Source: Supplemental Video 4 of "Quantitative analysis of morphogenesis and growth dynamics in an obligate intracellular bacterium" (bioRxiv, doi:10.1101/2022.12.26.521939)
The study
The authors develop methods to measure cell wall composition, shape, division and population growth of Rickettsia parkeri, a bacterium that lives free in the cytoplasm of host cells.

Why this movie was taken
It belongs to the development of an imaging-based population growth assay in a plate reader. Human lung epithelial A549 cells were infected for 24 h before imaging with R. parkeri making cytoplasmic AausFP1, a very bright GFP (green; marks the bacteria; the host cells carry no marker). No drug treatment is mentioned. This is the GFP channel alone; phase contrast is a separate video. Methods: 20x objective, 33 °C, 5% CO2, images every 3 h for about 55 h; 9 image fields and 10 slices from the well centre, stitched, background-flattened and merged by focus stacking. Rectangular brightness steps may be field borders. The clock starts at 0:00:00; its late reading is hard to make out. The scale bar label is not legible and the bar length differs between first and last frames, so the magnification may change.

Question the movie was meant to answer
How does the bacterial GFP signal in the infected culture behave over the imaging period?

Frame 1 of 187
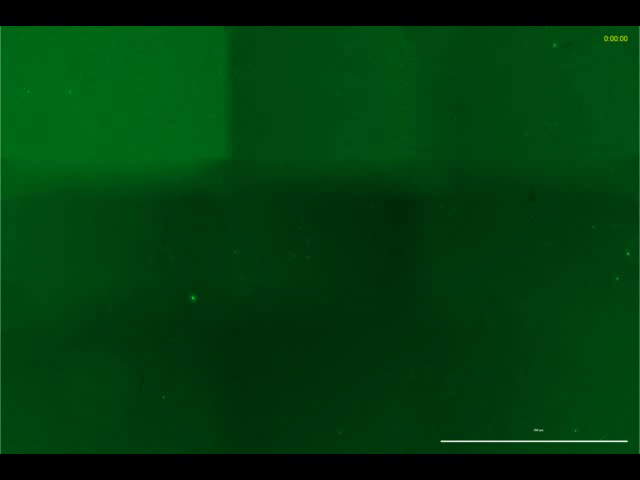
Rickettsia parkeri can grow only inside a host cell, here A549 lung epithelial cells that carry no marker and so cannot be seen in this channel. Phase contrast of the lower centre of the same culture shows that the hosts are not a closed monolayer: they lie in strands and small clusters separated by largely bare gaps. From other work, the bacterium enters host cells, escapes the vacuole soon after entry, and divides in the cytosol, doubling over several hours. It also polymerises host actin to move and pushes into touching neighbours in membrane protrusions (PMC11796396), so one infected cell can seed a spreading focus, but only along connected cells. Because each bacterium makes its own AausFP1, total fluorescence should roughly follow bacterial mass, provided expression per cell stays steady and dead bacteria do not hold on to their signal. The experiment asks whether that signal can serve as a growth curve.

At the start, already 24 h after infection, the bacterial load is low. AausFP1 appears as a few scattered points, one clearly brighter than the rest, with small clusters of very faint specks between them that are probably early foci within single host cells or small groups of them. Individual rods are not resolved, and a bright point could also be debris. The broad brightness differences follow the stitched fields, so they do not indicate infection. Most host cells have no detectable bacteria yet.

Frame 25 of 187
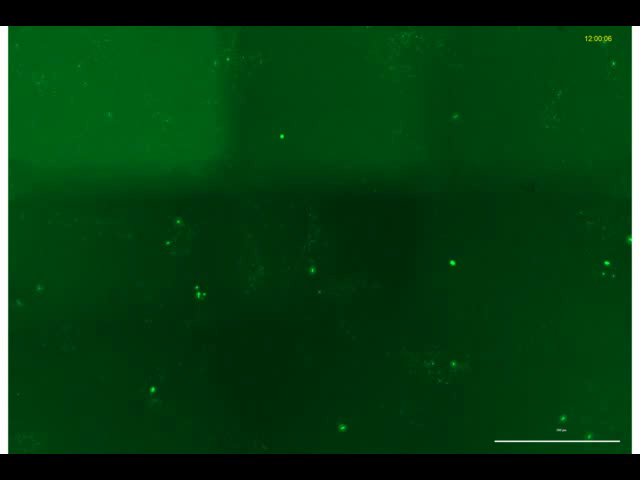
Over these 12 h (to 36 h after infection), the bacteria multiply and the infection expands from local foci. One focus near the lower right edge is barely detectable at first, shows a few AausFP1 specks by 3 h, and becomes a widening cloud of fine specks by 12 h. Similar clouds brighten or emerge elsewhere, supporting the earlier reading of faint clusters as early foci. Many are loosely scattered, as expected if dividing bacteria also disperse by actin-based motility and cross into neighbouring cells, though neither the rods nor the host borders are resolved here.

Compact bright points increase too, and some probably mark heavily loaded or rounded host cells. Others are less trustworthy as growth: one intense point appears at 6 h and is gone by 9 h, while another appears abruptly at 9 h, without a preceding focus. These are probably detached infected cells or debris drifting over the culture. Most host cells still lack detectable bacteria, and part of the dark area is simply bare: phase contrast still shows open gaps between the host strands.

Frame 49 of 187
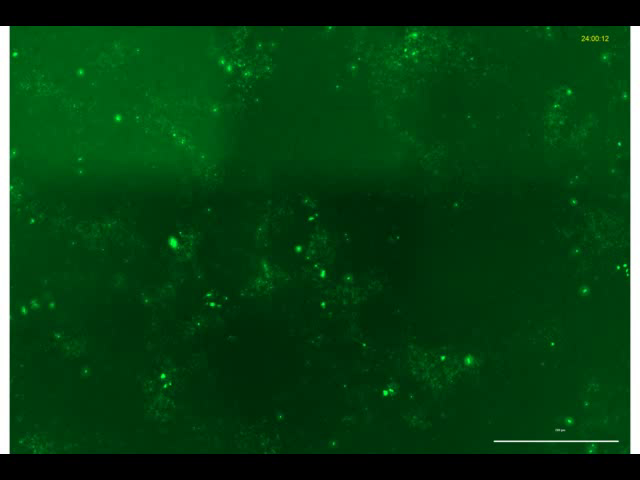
The bacteria are now amplifying and spreading clearly, with the steepest visible rise between 18 and 24 h (42 to 48 h after infection). Established foci stay in place while filling in and widening: the lower right focus goes from sparse AausFP1 specks to a dense, grainy patch. The rise comes from these foci, not the field background, so it supports bacterial growth. Division probably supplies the density and actin-driven spread into neighbours the widening, though neither is resolved.

New patches also become detectable, including one near the right edge by 21 h. They could be late-emerging original infections or secondary seeding. Two compact points within the lower right focus persist and brighten, consistent with heavily loaded, perhaps rounding, host cells. Other bright points and clumps change position or vanish between 3 h images, so they are probably loosely attached or floating infected cells or debris. Infection remains patchy, with large areas lacking detectable bacteria.

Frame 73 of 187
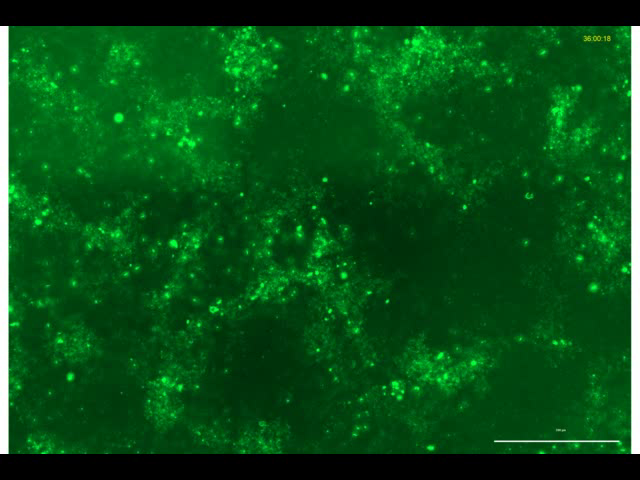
The bacteria are still in rapid growth, with no plateau by 36 h (60 h after infection). AausFP1 above local background rises about threefold between 27 and 36 h, a doubling every 5 to 6 h on the display scale, while the background between foci changes little, so the gain again belongs to the bacteria. Existing foci become dense and grainy, and neighbouring ones now join: the central patches form a continuous arch, and a band of specks extends down from the large upper focus. Phase contrast of the lower centre shows why the infection takes this shape: the right leg of the arch follows a connected strand of host cells. Continued division plus spread between touching cells would explain this filling better than release and random reinfection, though the latter could seed some smaller patches.

The large area beneath the arch that stays almost free of bacteria is mostly a bare gap in the host layer, as is the nearest corner of the dark area to its right, so bacteria have little to grow in there. Round, compact bright bodies multiply within the foci. They are probably heavily loaded host cells rounding up, since some rounded cells are present in phase contrast, but most hosts in that region still form intact clusters.

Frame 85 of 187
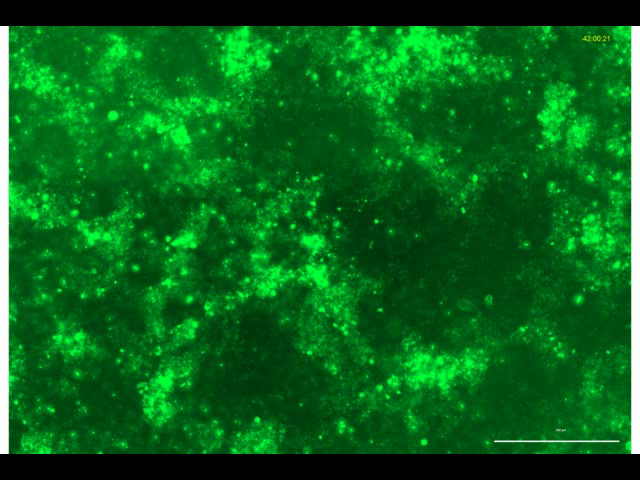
The bacteria are still amplifying at 42 h (66 h after infection), with no plateau. AausFP1 above local background rises by a similar factor, nearly 1.5-fold, in each 3 h step from 36 to 42 h, so growth remains close to exponential with a doubling near 5.5 h on the display scale. Most of the gain lies within existing foci, whose grainy texture merges into solid bright areas as bacteria probably pack the host cytosol. About 1% of the image has reached the display ceiling, so further growth in the brightest parts is starting to be hidden.

The infected host layer is also changing shape. Along the left side of the central arch, loose speckle at 36 h becomes compact, sharp-edged clumps with dark gaps between them by 42 h, and an angular mass forms in the upper left focus. Phase contrast of the lower centre supports host cells drawing together: strands that were flat at the start are now thick mounds, and the heavily infected mounds at the lower right begin to show hard, refractile cell outlines. Without an uninfected control, how much of this clustering is due to infection is unknown.

Margins advance less than the foci brighten. The area beneath the arch stays dark because it holds few host cells.

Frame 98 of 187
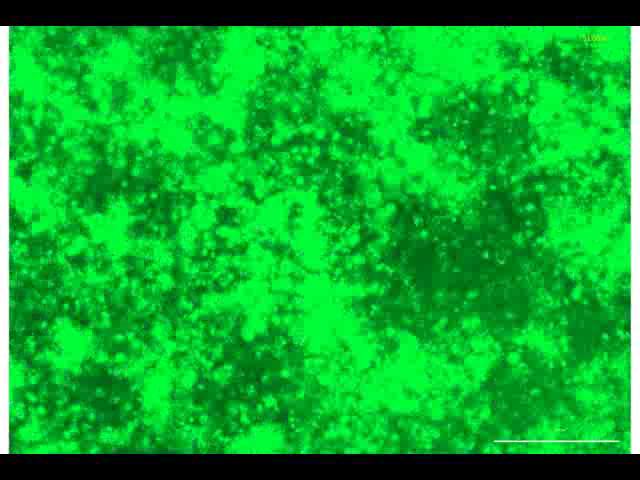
The bacterial signal is still rising, with no plateau by about 51 h (75 h after infection), but the host cells now begin to fail. AausFP1 climbs more in each 3 h step as foci merge into a near-continuous network. Two clumps at the apex of the central arch hold position, enlarge and finally fuse with their surroundings, as expected if packed host cells keep filling while neighbours become infected. Over the same hours, phase contrast of the lower centre shows the heavily infected mounds turning into packs of round, refractile cells, clearest from 48 h. Rounding concentrates bacteria and thickens the layer, so part of the brightening need not be division.

Formerly dark areas gain signal too. The areas beneath the arch and at the near corner of the dark region to its right were bare gaps, so this is not late infection of resistant cells. Loose round cells and blurred floating bodies enter these gaps in phase contrast by 48 to 51 h, which fits the bright bodies beneath the arch and the ring-like bodies to its right as detached, partly out-of-focus infected cells.

The background also brightens by 51 h, probably from scattered and out-of-focus light, with released bacteria or free GFP possible. About 17% of the image is at the display ceiling, and heavy compression prevents judging whether growth is slowing inside the foci.

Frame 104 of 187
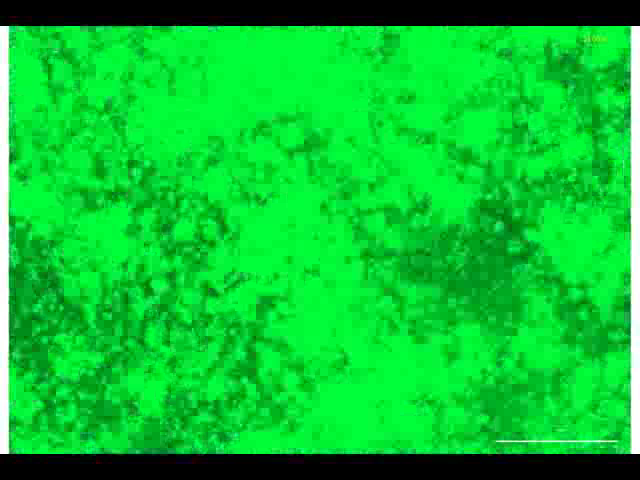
The bacterial signal shows no plateau by about 54 h (78 h after infection), but host rounding and scattering now contribute to its spread. In this single 3 h step, AausFP1 fills most of the formerly dark, speckled gaps across the upper and central field, and the arch and upper focus merge into one sheet. Phase contrast of the lower centre shows refractile, rounded host cells expanding to most of the view and spilling into former gaps, where AausFP1 rises with them. Packed, rounded cells being displaced explain such fast filling better than bacteria that take hours to double. The jump is not a growth rate: about a third of the image now sits at the display ceiling, so a modest rise can turn many areas solid.

The area right of the arch shrinks from its margins. Its nearest corner was a bare gap, so the grainy signal there probably marks infected cells moving in rather than infection advancing through a cell sheet. Its interior brightens more evenly, which fits scattered or out-of-focus light.

The culture no longer rises uniformly. The left edge and lower left still gain, but less than elsewhere, and host cells there keep a broken texture, so they look darker by contrast with the filled centre. Hosts there may be sparser or already rounding, but the phase view does not cover them.

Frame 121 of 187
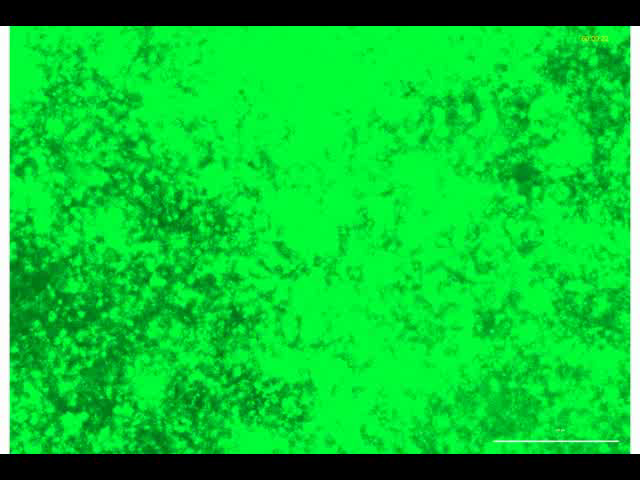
The bacterial signal levels off across the culture between 57 and 60 h on the clock (81 to 84 h after infection), as host cells finish rounding. Mean displayed AausFP1 peaks at 57 h and slips slightly by 60 h, while nearly half the image is at the display ceiling, so the true peak could be hidden. A sister culture with dimmer GFPuv, whose display does not saturate, turns over at about 54 to 57 h, which supports a real turnover.

The dark area right of the arch largely fills by 57 h and more by 60 h. Phase contrast of its nearest corner shows a former bare gap now littered with round cells, and the whole lower centre rearranges strongly in these two steps. Displaced infected cells settling there are therefore more likely than new infection.

On the left, formerly solid areas break into small, compact bright bodies separated by widening dark gaps, first along the lower left edge and then up toward the top. A smaller dark patch opens near the upper right. In the lower centre, round cells cover nearly the whole phase view by 60 h, so the small bodies are probably rounded infected hosts. Rounding suggests dying hosts, which would end bacterial growth, but death and lysis are not reported directly.

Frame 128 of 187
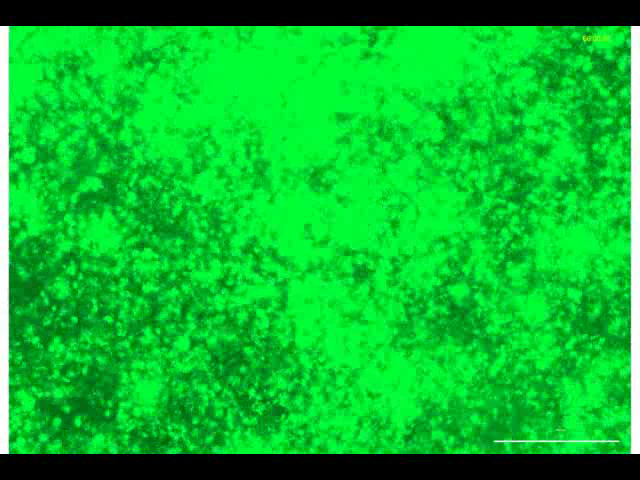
The infected culture has tipped from gain to loss of AausFP1 by about 66 h on the clock (90 h after infection). Dimming is no longer confined to the left: by 63 h a dark patch opens in the lower right, and by 66 h it widens and gaps appear across much of the right side, the centre and the top. The late-filled area right of the arch fragments as well, so it held solid AausFP1 only briefly. Mean displayed signal falls in both steps, more in the second.

The loss does not require host cells to leave. Phase contrast of the lower centre shows round cells still covering the view, about as densely as at 60 h and increasingly settled in place, while AausFP1 dims both in the packed mounds and in the former gaps. Because Rickettsia needs living cytosol, bacteria in these rounded, probably dying hosts are likely to stop growing and to leak or lose GFP. Suspended material settling would also clear the haze between bodies, so the dark gaps need not be bare substrate. Bleaching by repeated imaging could contribute.

Straight edges near the centre follow the stitching, but the gaps cross several fields, weakening a flattening artefact. Saturation still hides changes in the remaining solid areas.

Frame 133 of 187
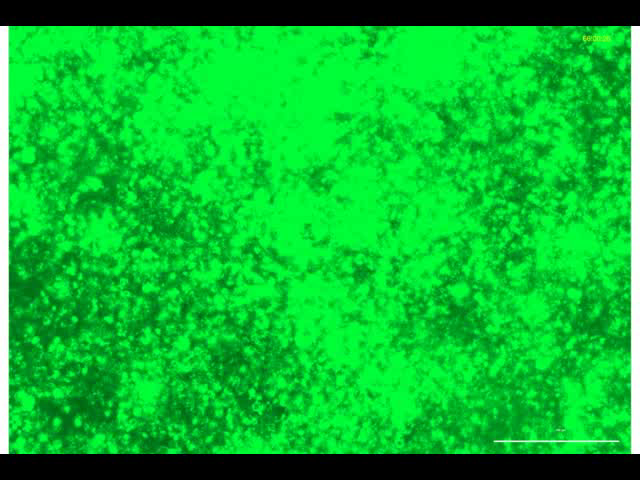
The infected culture does not visibly change here. The clock still appears to read about 66 h (90 h after infection), and the same infected clumps and gaps stay in place, so this is almost certainly the same 3 h image. It comes through with less compression blur, so the finer grain is not new fragmentation.

The clearer view does refine the picture of the failing monolayer. On the left, the gaps are not empty: AausFP1 remains as fine specks and small compact or ring-like bodies over a diffuse haze. That suggests host cells there have rounded or broken up and left bacteria or infected fragments behind, rather than lifting off cleanly as a sheet. The haze could be GFP released from lysed bacteria, or just out-of-focus light. Persisting fluorescence does not show that these bacteria are alive, since a stable GFP can outlast growth, so signal may overstate the viable population at this stage.

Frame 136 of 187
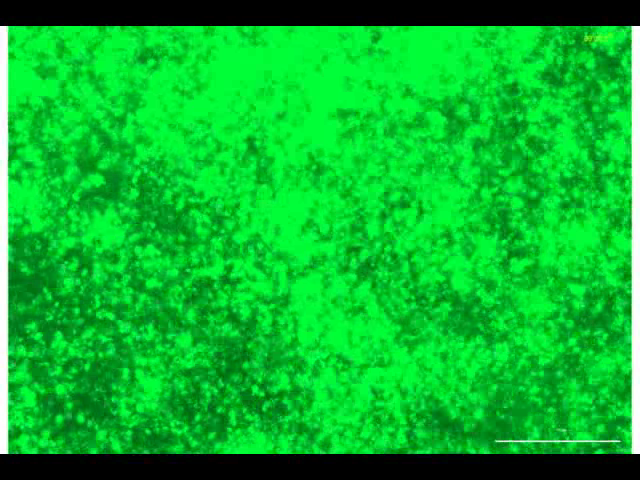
The culture keeps losing AausFP1, and the loss now reaches areas that were solid one image earlier. All of it comes in one 3 h step, to about 69 h (93 h after infection). Right of centre, solid signal breaks into grainy clumps with dark gaps, and along the lower right a bright patch largely disappears as the dark area beside it widens. Compression softens this image, but blur alone would not open such gaps.

The left side, which dimmed first, changes less: its small bodies and haze mostly persist, although a remaining bright cluster at the lower left shrinks. The upper centre and a central column still look solid. The dimming is therefore staggered, but host failure need not be. In the part of this column covered by phase contrast, the hosts are already a dense pack of round cells, and the round cells across the lower centre keep nearly the same arrangement through this step. Solid AausFP1 thus marks where many rounded, infected cells are piled together rather than intact hosts, and thin areas fall below the display ceiling first. Leakage or loss of GFP from bacteria and hosts, and clearing of haze, probably now outweigh any remaining growth.

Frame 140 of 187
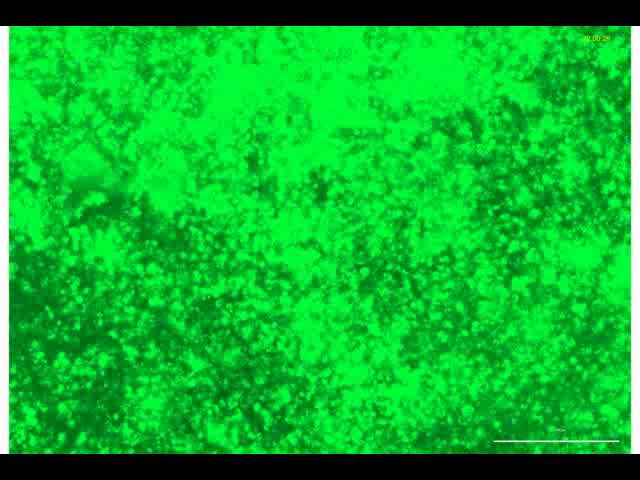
The culture keeps losing AausFP1 at about the same pace as in the last step, as the clock reaches about 72 h (96 h after infection). Landmarks on both sides shift together by roughly 30 µm, so most apparent rearrangement is displacement of the stitched image, not cell movement. Allowing for that, the central column, which was still solid, thins into grainy clumps and a small dark gap opens in the middle of the field. Phase contrast shows no matching departure of host cells from the lower part of the column: it was already, and remains, a pack of round cells. The change is therefore probably fading of bacterial signal within or around rounded hosts.

On the left, a bright cluster and the crescent above it persist, so infected remnants there probably remain attached. Above them, two patches turn solid bright. Their smooth, soft-edged look fits detached clumps drifting over the layer better than renewed growth, and phase contrast of the lower centre shows blurred, out-of-focus material floating at this time point. Signal in this phase therefore includes drifting debris as well as bacteria in settled cells.

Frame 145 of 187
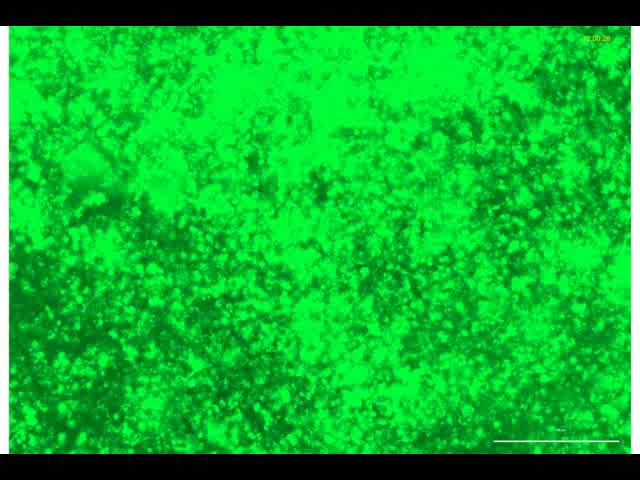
The infected culture does not visibly change here. The clock reads 72 h (96 h after infection), and the same clumps, gaps and solid areas of AausFP1 stay in place, so this is almost certainly the same 3 h image with slightly less compression blur. The sharper grain is not further host break-up.

The clearer view supports staggered dimming. The small gap in the middle of the field and those to its right hold up as real, and many are bordered by compact or rounded bright bodies, probably rounded host cells still carrying bacteria. The upper centre stays solid, but that does not mean its hosts are intact: in the lower centre, where phase contrast is available, areas that stayed solid for hours were already packed with round cells. Display saturation could also hide early loss there. The two newly bright patches on the upper left remain smooth and soft-edged, making compression alone a weaker explanation and out-of-focus detached material more likely. Whether any of these bacteria are still dividing cannot be judged.

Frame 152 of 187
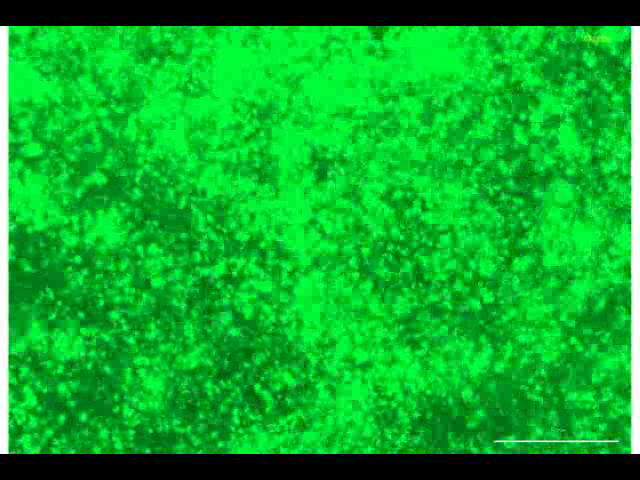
The culture keeps losing AausFP1 over two 3 h steps, to about 78 h (102 h after infection; the clock is smeared). The upper centre now loses much of its solid signal, becoming grainy, with only separate bright blocks remaining along the top. The lower centre also thins, and the dark area at the lower right widens. Compression softens these images, but it would not explain such selective dimming. Phase contrast of the lower centre shows round cells holding their places with little change in cover, so the fading there is loss of bacterial signal rather than departure of hosts.

The two smooth patches on the upper left vanish in the first step. At the same time, a compact patch appears right of centre and another brightens the lower central column, and both are gone by the second. Bacteria that take hours to double would not produce and lose such patches this fast, so drifting detached infected material is the better explanation. By contrast, the left-hand cluster and the crescent above it persist after a shared image shift, so those remnants probably remain attached. Net bacterial growth is unlikely, although surviving hosts could still support some division.

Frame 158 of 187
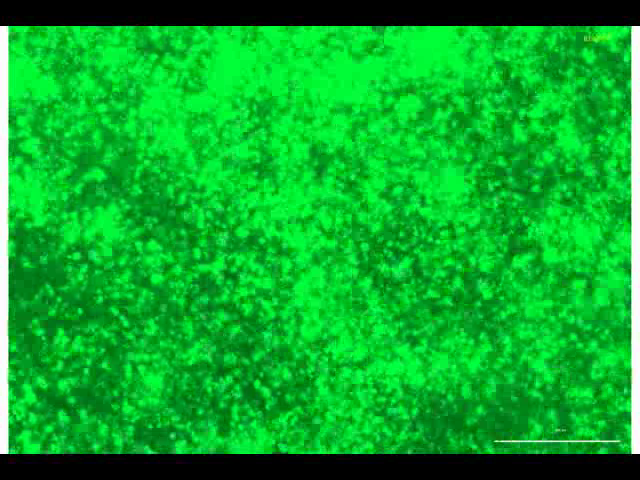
The culture is still losing AausFP1, but more slowly, in one 3 h step to about 81 h on the clock (105 h after infection). The crescent, the left-hand cluster and the small central gap all stay in place, so the fading elsewhere is not image shift. The central column and lower centre thin slightly further into separate grains. On the right, a smooth round patch fades while the brighter cluster just below it shrinks a little and turns grainier, consistent with rounded hosts leaking or shedding bacteria.

Phase contrast of the lower centre is now almost static: the same round cells stay in place from one image to the next. The hosts there finished rounding many hours ago, so the slow decline probably reflects GFP and bacteria being lost from spent cells, not intact hosts still failing. Bright blocks along the top largely persist, probably where rounded cells lie thickest, though intact hosts there cannot be excluded. A soft bright patch appears right of centre without a preceding focus, more like drifting detached material than regrowth. Because a stable GFP can outlast its bacteria, this slow fall cannot be read as a bacterial death rate.

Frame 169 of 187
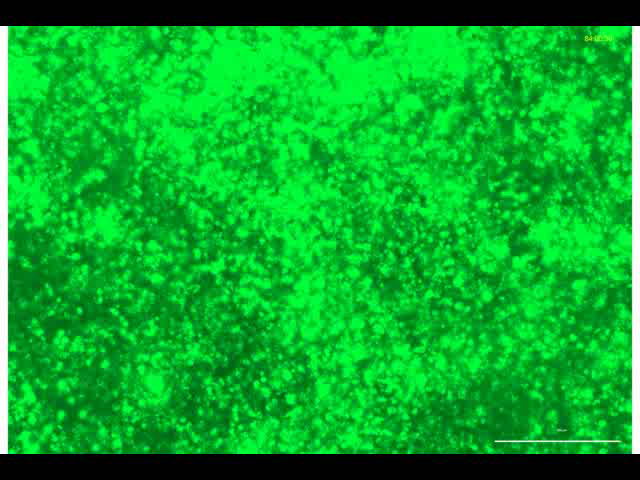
The infected culture is approaching a late, mostly stable state, with one modest 3 h change to 84 h on the clock, now legible (108 h after infection). The left-hand cluster, the crescent above it, the small central gap and the top bright blocks all persist, so much of what remains is probably attached infected material. The lower centre turns slightly grainier, but the later finer grain within the same image is compression clearing, not further host break-up.

The soft patch right of centre fades in this single step, supporting drifting detached material rather than regrowth. The bright cluster near the right edge, which I described as shrinking, now looks denser. Settled debris or a focus change could explain that, though growth in a few surviving hosts cannot be excluded.

With most hosts probably spent, AausFP1 is levelling off well above its starting level. The residual signal probably mixes bacteria in host remnants with stable or released GFP, so this flattening does not show a stable living population.

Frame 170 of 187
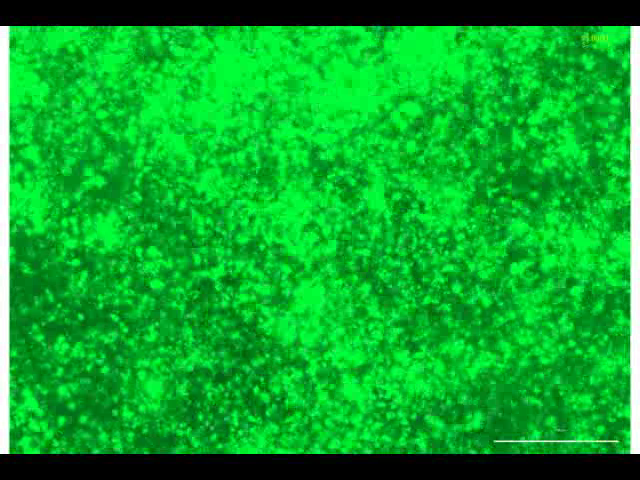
The infected remnants change little in one 3 h step, to about 87 h on the clock (111 h after infection; the digits are smeared). The cluster near the right edge, which had looked denser, loses its solid AausFP1 and becomes grainier, so its brief gain fits settled debris or a focus change better than growth in surviving hosts. Small bright bodies in the dark area above it also thin out slightly, probably as host remnants fade or disperse.

A narrow bright patch appears right of centre without a preceding focus, again more like drifting material than new infection. The left-hand cluster, the crescent above it, the lower central column and the top bright blocks persist through a small shared image shift; compression softens the crescent but it keeps its shape and place. Such fixed landmarks, together with the nearly static round cells in phase contrast, show that most of the remaining signal sits in attached remnants. Overall, there is no sign of renewed bacterial growth, and what AausFP1 remains still cannot separate living bacteria from stable GFP.

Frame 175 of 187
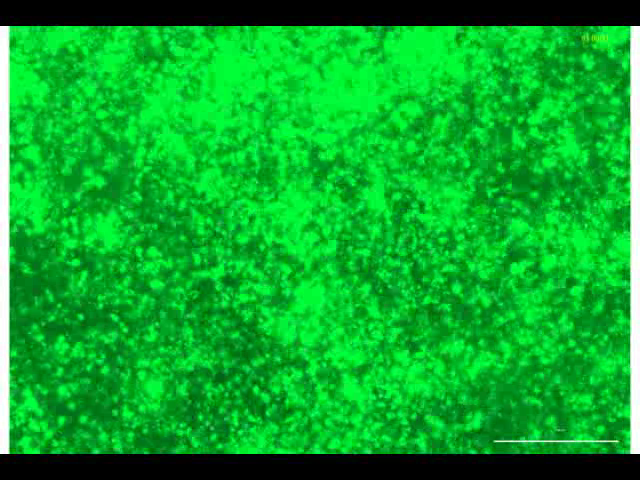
The infected culture does not visibly change here. The clock is still smeared, but the same AausFP1 clumps and gaps stay in place with only slight sharpening and small shifts in contrast, so this is almost certainly the same 3 h image, about 87 h (111 h after infection). The slightly clearer grain around the lower right gap is not further host loss.

The image still supports the picture of a spent host layer. The cluster near the right edge remains grainy, so its loss of solid signal holds up. The narrow patch right of centre also remains, but because no new time point has been recorded, that does not show it is attached or growing. The crescent above the left-hand cluster is still present, consistent with an attached remnant. Nothing here can tell living bacteria from GFP left in host remnants.

